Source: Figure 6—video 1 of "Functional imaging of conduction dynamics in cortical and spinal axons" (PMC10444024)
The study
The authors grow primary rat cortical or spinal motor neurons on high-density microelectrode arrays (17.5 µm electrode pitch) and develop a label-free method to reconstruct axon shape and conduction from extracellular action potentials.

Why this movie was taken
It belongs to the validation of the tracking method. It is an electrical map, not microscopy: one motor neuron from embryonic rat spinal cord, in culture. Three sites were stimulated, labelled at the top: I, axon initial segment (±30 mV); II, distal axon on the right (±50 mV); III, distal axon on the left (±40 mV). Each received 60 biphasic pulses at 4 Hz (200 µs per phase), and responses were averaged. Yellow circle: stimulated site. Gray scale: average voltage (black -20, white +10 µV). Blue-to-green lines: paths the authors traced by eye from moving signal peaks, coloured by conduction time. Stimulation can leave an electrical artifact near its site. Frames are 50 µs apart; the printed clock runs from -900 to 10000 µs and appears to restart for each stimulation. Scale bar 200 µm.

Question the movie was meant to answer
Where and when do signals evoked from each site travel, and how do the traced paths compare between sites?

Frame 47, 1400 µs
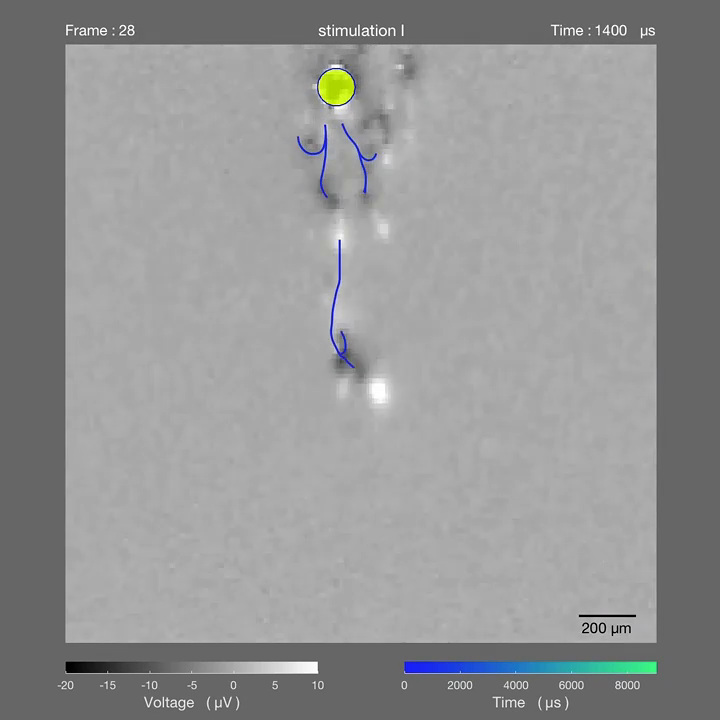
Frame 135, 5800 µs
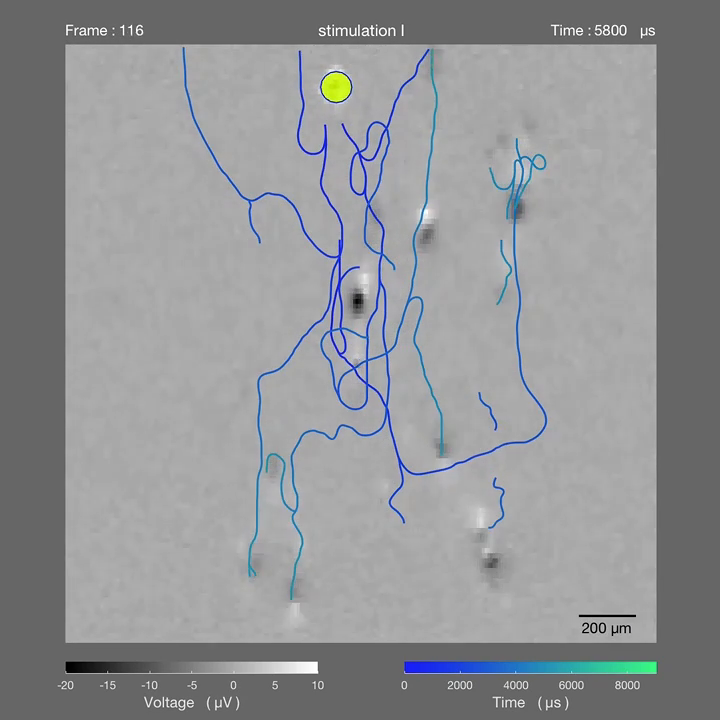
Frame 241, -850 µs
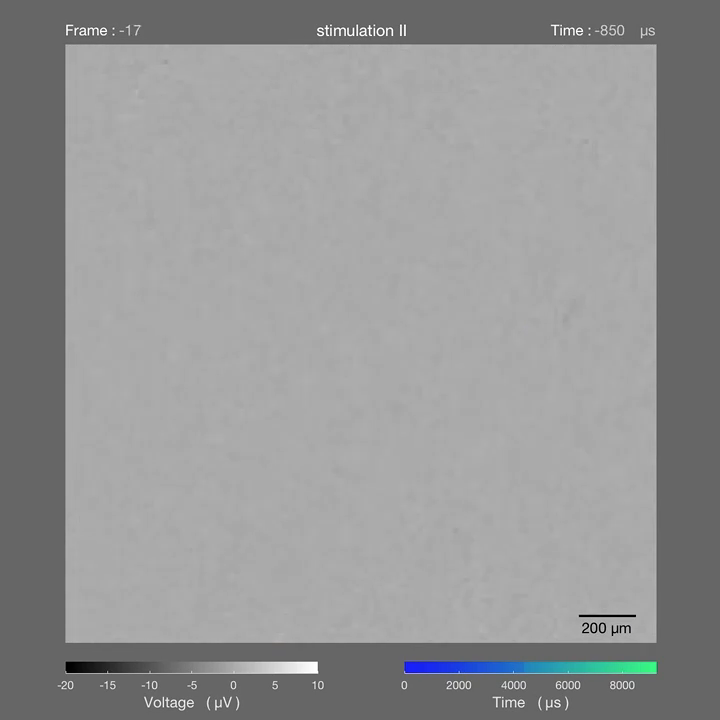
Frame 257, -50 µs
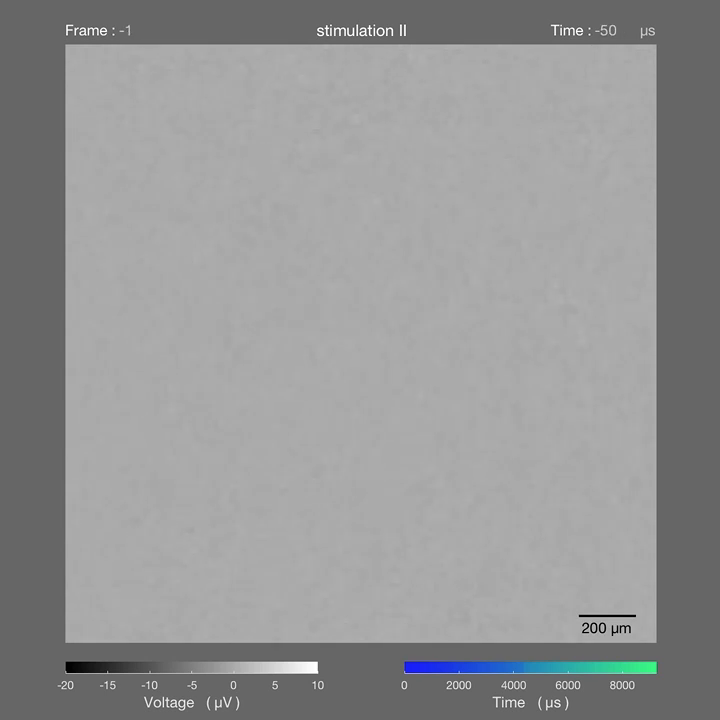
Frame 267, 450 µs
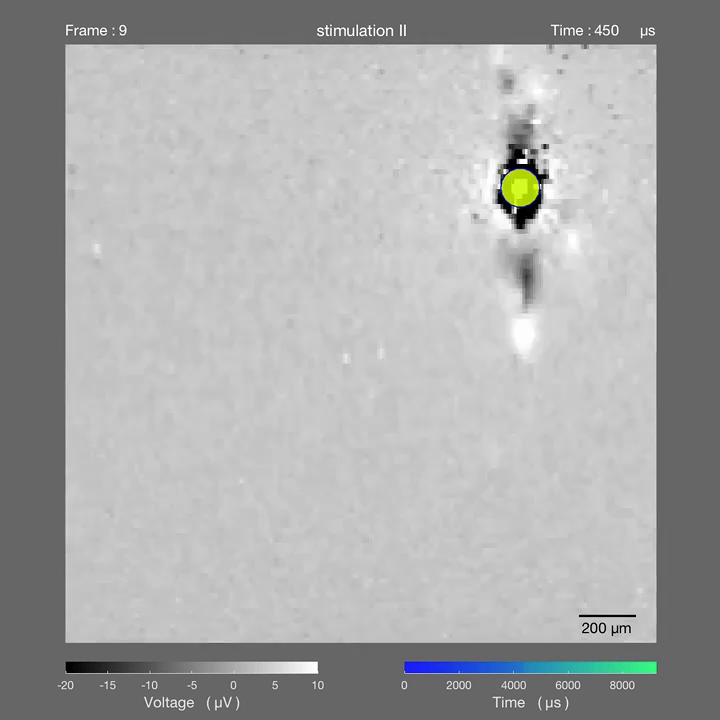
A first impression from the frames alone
Site I may drive one branch, the main axon, rather than a shared initial segment. Seen: after stimulation I the main axon is already active about 370 µm out at 300 µs, but the two sisters fire only from about 900 µs. In II the backward spike passes site I and continues off the map before the sisters fire. According to the earlier notes, spontaneous spikes start all three together. Inference: a pulse to a shared initial segment should launch all branches with little lag. A lag that matches the detour time in II suggests the electrode excites the main axon downstream of the true junction. The orthodromic reference for the validation would then be partly antidromic.

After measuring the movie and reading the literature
"Initial segment" electrode probably excites just one branch
In one motor neuron, the electrode labelled as stimulating the shared start of the axon appears to excite only one of three branches already separate there; the other two fire about one millisecond late, probably because the spike first runs back beyond the map edge.

The decisive tests are missing: there is no ankyrin-G stain, the artefact hides the upward spike in stimulation I, and only one neuron could be examined. One measurement also went partly against the reader: the delay is about 80% of the predicted detour, not equal to it.

What is seen is clear. When an electrode fires a spike at the shared root of an axon, all branches should light up almost together, as they do spontaneously. Here, after stimulation I, main branch M is active about 370 µm away at 300 µs, while both sisters (2 of 2) are near background from 500 to 900 µs and follow at about 1 ms. They trail M by 1047 and 1126 µs; spontaneously the offsets are -45 and 126 µs. Weak dips on L and R at 300-400 µs, near M or the artefact, count slightly against this.

The other two stimulations (2 of 2) suggest why. From site II the spike climbs M past the site-I row, leaves the map, and about 0.86 ms later spikes come down L and R. From site III it climbs L and returns down R and M. The branches therefore join functionally beyond the map edge. The authors' spontaneous video draws three separate lines past the site row, and the spontaneous spike reaches the edge before that row.

The simplest cause, inferred rather than seen, is that the electrode excited M after it had split off; one spike ran outward, its twin back to the junction and down the sisters. The 20% shortfall could mean a second start nearer the trunk, or slower passage in II. Site I is then probably distal to the initial segment, but a long or unusual segment is not excluded; amplitude cannot decide, being clipped and masked.

The paper calls site I the AIS and AIS stimulation orthodromic. Figure 6A draws the trunk and the L-M split inside the site-I circle, roughly 100 µm nearer the soma than the movie places it, while sites II and III agree; the landmarks are hand-read, with a worst error of 67 µm.

The consequence is limited. Traced segments in stimulation I run outward, so path shapes stand; the label and latencies between primary branches are what change. Bidirectional spread is already stated in PMC4980679. This is an unreported instance in one neuron, not a new principle.

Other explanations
1. Site I is a shared AIS or trunk (paper label): predicts spontaneous-like lags. Against: 1.05-1.13 ms observed versus -0.05 to 0.13 ms, and the turn is off-map. 5-8%.

2. The pulse starts M near site I and separately excites trunk or soma nearer the junction. For: the lag is 0.2-0.3 ms short. Against: ±30 mV was the lowest of the three voltages; slower passage in II would also explain it. Not tested. 12-15%; sisters still start upstream.

3. L and R excited directly but late. Against: M is launched by the same pulse with no such delay; L and R are near background at 500-900 µs. For: weak dips at 300-400 µs. About 3%.

4. Artefact hides early L and R spikes. It does hide rows near the site, but M is seen at rows 186-284 in the same frames. About 2%.

5. Another neuron. Untraced signals at upper right in I suggest another axon is recruited, but L and R follow the same tracks in all conditions. Unlikely.

6. A long or branch-bearing AIS includes site I, or more than one axon leaves the cell. Compatible with the late sisters; needs ankyrin-G. Not excluded.

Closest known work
Nearest: PMC4980679 (opened, passages), by a shared author. Same: positive-first 200 µs pulses; evoked activity "always spreads in both directions" from the site; lowest threshold typically near the AIS, though an antidromic site was lowest in 2 of 13 neurons. Different: cortical neurons, and in the passages read no re-entry into sister branches from a site named AIS.

PMC5633342 (opened, passages): stimulates near the AIS and treats arrival as activation latency plus propagation from the site. Entry into branches by an upstream detour was not seen in the passages read.

PMC4779934, PMC6742744, PMC7612575, PMC4325909: search openings only, not opened.

Left as new: only this instance, in 1 neuron, and the figure-movie disagreement about site I.

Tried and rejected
First tracking of M in stimulation I failed (5 rows) because the artefact offsets the whole field; redone after far-field subtraction (42 rows, residual 15 µs). A check failed on memory after the panel bounds; the scale bar was redone, the duplicate-frame check was not. Absolute launch time was rejected: M extrapolates to -151 µs, so only branch-to-branch lags are used. A single star junction fits poorly if III L-to-R is 994 µs, but that value is noisy (local median gives about 1220), so no branching order is claimed. Amplitude as proof of AIS position was rejected because of clipping, overlays and the array edge.

